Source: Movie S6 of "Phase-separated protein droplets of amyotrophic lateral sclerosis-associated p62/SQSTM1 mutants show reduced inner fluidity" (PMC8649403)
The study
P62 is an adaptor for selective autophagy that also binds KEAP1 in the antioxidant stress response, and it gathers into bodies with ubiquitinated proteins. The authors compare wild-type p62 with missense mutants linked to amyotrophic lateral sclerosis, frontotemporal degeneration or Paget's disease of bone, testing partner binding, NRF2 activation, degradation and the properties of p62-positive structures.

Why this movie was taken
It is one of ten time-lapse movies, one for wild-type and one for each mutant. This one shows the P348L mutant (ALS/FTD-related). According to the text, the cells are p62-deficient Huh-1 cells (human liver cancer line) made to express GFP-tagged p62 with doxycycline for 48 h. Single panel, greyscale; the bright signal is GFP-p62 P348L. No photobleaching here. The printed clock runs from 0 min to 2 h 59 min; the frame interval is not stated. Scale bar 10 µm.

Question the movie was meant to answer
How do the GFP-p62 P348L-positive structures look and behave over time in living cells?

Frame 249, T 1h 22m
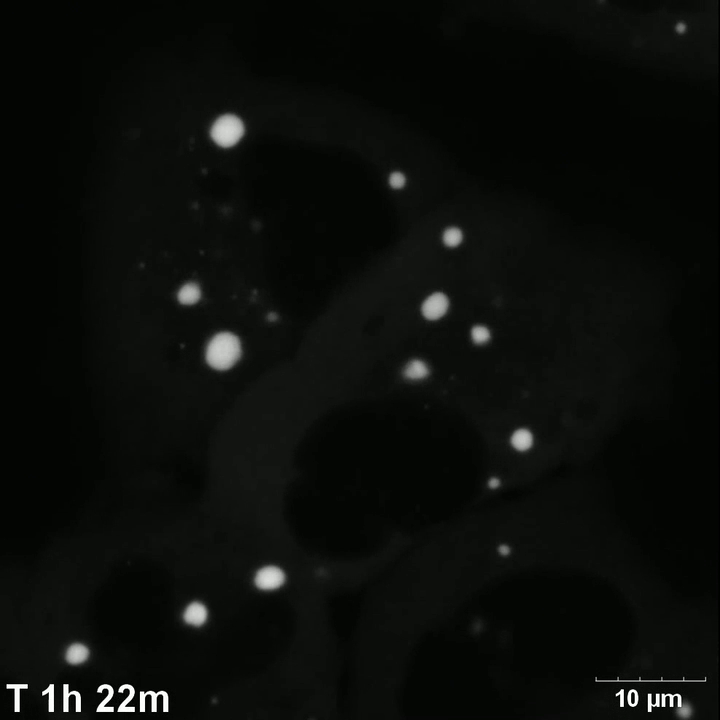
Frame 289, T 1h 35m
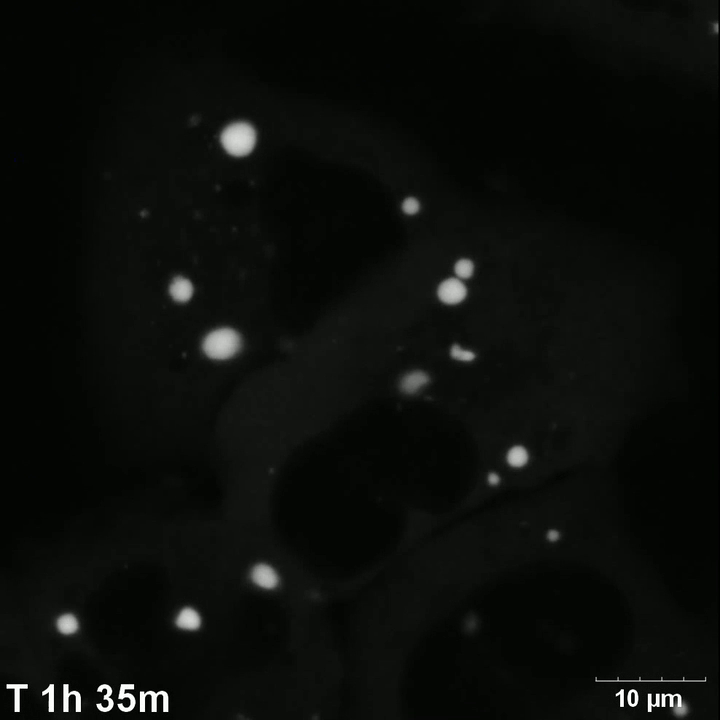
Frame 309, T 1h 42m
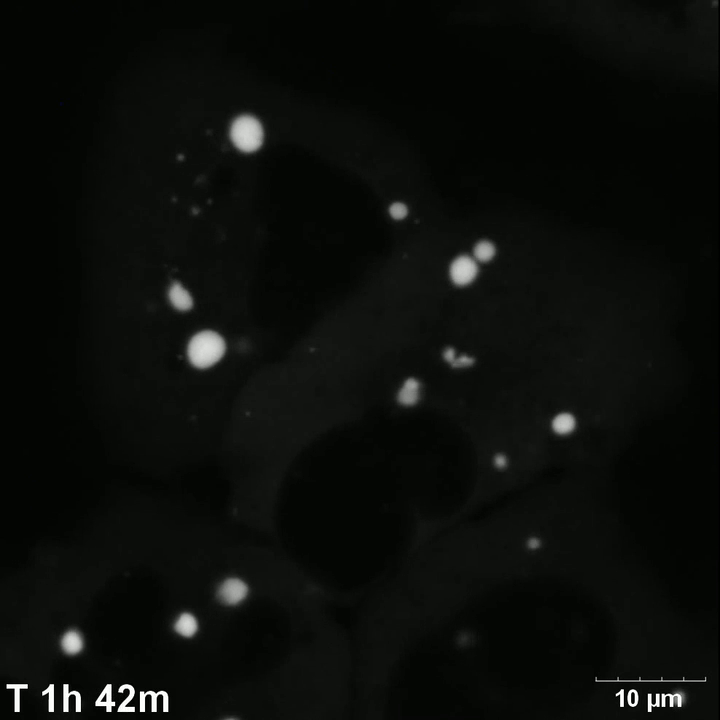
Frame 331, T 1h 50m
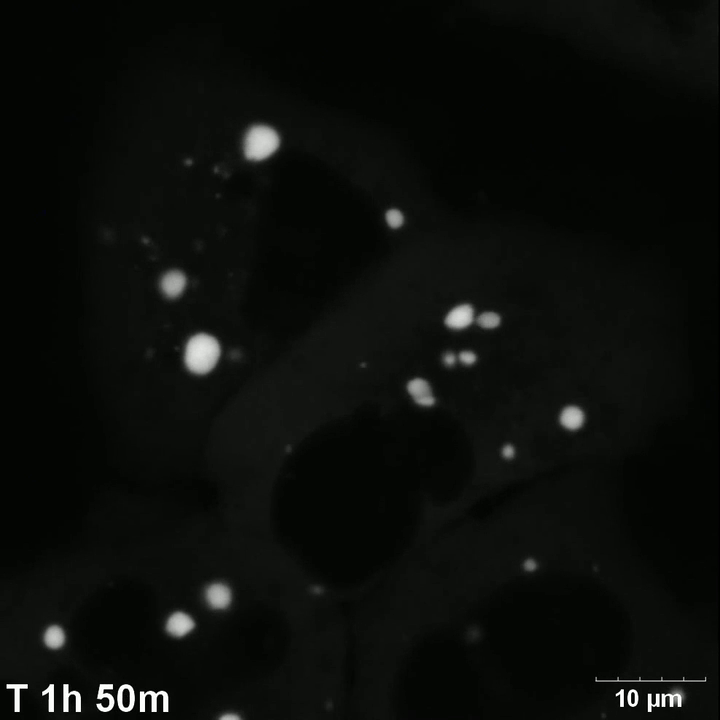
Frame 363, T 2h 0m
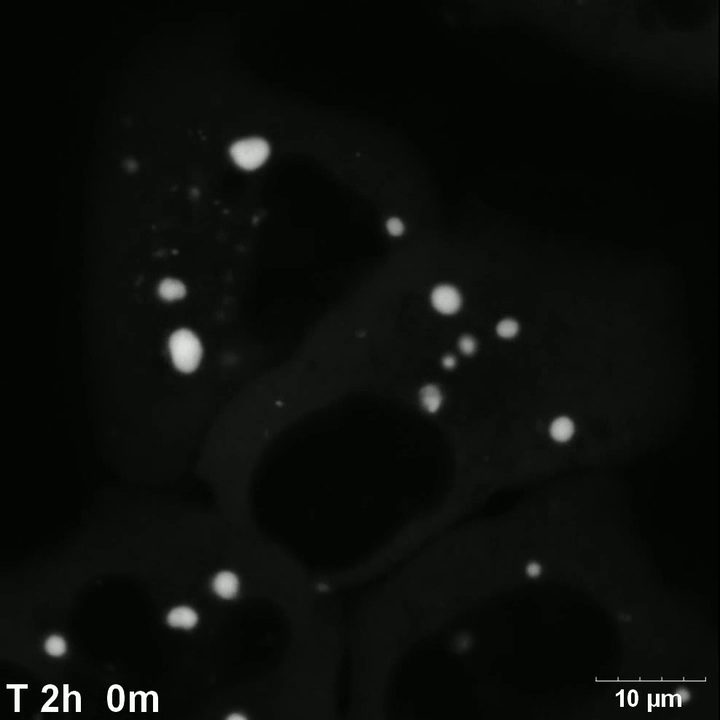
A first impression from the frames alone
A small body beads into a chain and splits, although larger bodies round up faster. Seen: a small oval body becomes a rod by about 1h 33m, a bent chain of lobes at 1h 35m-1h 42m, and two separate pieces by 1h 46m. It stays non-spherical for more than 10 min, whereas bodies about 2-3 µm across elsewhere round up in about 3-6 min. Established: capillary relaxation time scales with size, so a smaller droplet of the same material should recover faster. Inference: it is under sustained pulling or wrapped by membrane, it has temporarily stiffened, or it is a row of adhering subunits. Piecemeal sequestration by isolation membranes would give this shape, but the pieces persisted and one later remixed, which argues against immediate degradation.

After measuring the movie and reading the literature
A p62 droplet is stretched, beaded and split
In one living liver cancer cell, a small p62 droplet was drawn out into a bent string for about 12 minutes and split in two, but a larger droplet in the same cell was also stretched and split, so the small one was not unusually slow to round up; what pulled on them is not shown.

What cannot be tested here comes first: no membrane or filament is labelled, there is one focal plane, and there is no perturbation. The cause of the splitting is therefore inference.

The event itself is seen. A p62 body about 1.6 um across, near-round at 1h24m, lengthens from about 1h33m, bends at 1h35m and first resolves as two pieces at 1h45m. The pieces touch repeatedly and stay apart from about 1h56m. Signal does not fall (34-40k before, about 45k after), which argues against degradation, although the rise is unexplained. The movie has one image per 30 s with duplicated file frames and almost no saturation.

The paradox built on it does not hold. The first reader compared this body's long non-round phase with larger bodies that round up in 3-6 min. But the small body is not simply relaxing: its aspect ratio climbs, unevenly, from about 1.2-1.3 to 2.7 over about 12 min. Its larger piece then rounds in about 2.7 min, before deforming again on meeting its sister; when it later merges with a 2.7 um body, the product rounds in about 5 min. Two events agree with size scaling but cannot establish it. A 3.0 um body in the same cell is stretched for about 16 min and also splits.

Some measurements pull the other way. The pieces of that larger split remained at 1.3-1.65 for the next 3 min. The two largest bodies, in the neighbouring cell, never stayed non-round beyond 2.5 min. So size alone predicts neither behaviour, and local conditions are the likelier difference.

Stretching and splitting was seen twice, in one cell of one movie, and demonstrated in none of five others. Long-held bent or strung shapes are not limited to P348L: they appear in wild type and L341V, 2 of 4 other time-lapse movies by eye.

Outside deformation of a soft body fits best; adhering subunits or movement through focus remain possible, and stiffening is less likely. The paper describes motion and fusion and measures circularity in fixed cells. Fission is known for P-bodies and stress granules; I found none for p62 bodies in the passages and searches made. This is a modest, two-event case of a known kind. The decisive test is 3D imaging of p62 with endoplasmic reticulum, LC3/WIPI2 and microtubules, with and without nocodazole or ATG loss.

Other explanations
Wetting or piecemeal wrapping by isolation membranes (a form of the best explanation, about 15-20% of the total): for, multiple autophagosomes form on p62 bodies (PMC7782522) and S4 has lobes around a dark round area; against, both pieces persist with no loss of signal and one remixes with a free body. Needs LC3/WIPI2; untested. S9, the W338A L341A double mutant, was opened but its long runs were not inspected, so it does not decide.
Always-separate adhering subunits, or a body turning or shifting through the focal plane, about 20%: for, single plane, a neighbour that changes focus, unexplained signal changes; against, a near-round uniform start and a continuous 16 min draw-out in the second event. Needs 3D; untested.
Temporary stiffening, about 10%: for, P348L mobile fraction is reduced (Fig. 7C) and the larger pieces round slowly; against, the target elongates and its released piece rounds within minutes, and P348L FRAP half-time is shorter than wild type (Fig. 7B).
Frame duplication, saturation and bleaching do not explain the event.

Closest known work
PMC7779554 (opened by passages), nearest: a review reporting stress granule splitting and that P-body and stress granule fission occurs at endoplasmic reticulum contacts (citing Lee et al. 2020, not opened). Same: fission of a cytoplasmic condensate. Left as new: two such splits of p62 bodies, cause unknown.
PMC7782522 (opened by passages): p62 bodies are low-liquidity gels that fuse and carry multiple autophagosomes. Same protein and Huh-1 line; no splitting in the passages found.
PMC5939046 (opened by passages): p62 bodies are spherical, fuse and recover after bleaching; no fission in the passages found.
PMC13270050 (opened by passages): phosphorylation tunes p62 condensates; nothing relevant found for splitting or wetting.
PMC1090566 (abstract only): EB1-fragment aggregates change shape in a microtubule-dependent way; different protein.

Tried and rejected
Size paradox: over 24 main-movie tracks, the longest non-round run rises with diameter (Spearman 0.52, p 0.008), opposite to the claim. Tracks include merges, touching bodies and identity swaps, so this is a rough guide, and the largest bodies in the neighbouring cell stay round. Rounding times against size: only 2 usable events, and the early large split does not fit quick rounding. Duplicate frames, saturation and signal loss checked and rejected as causes. Not done: an automated count of splits in other movies, close inspection of S5 and S9, a test of correlation between nuclear shape and body shape. Searches for p62-body fission found no report; this is not proof of absence.

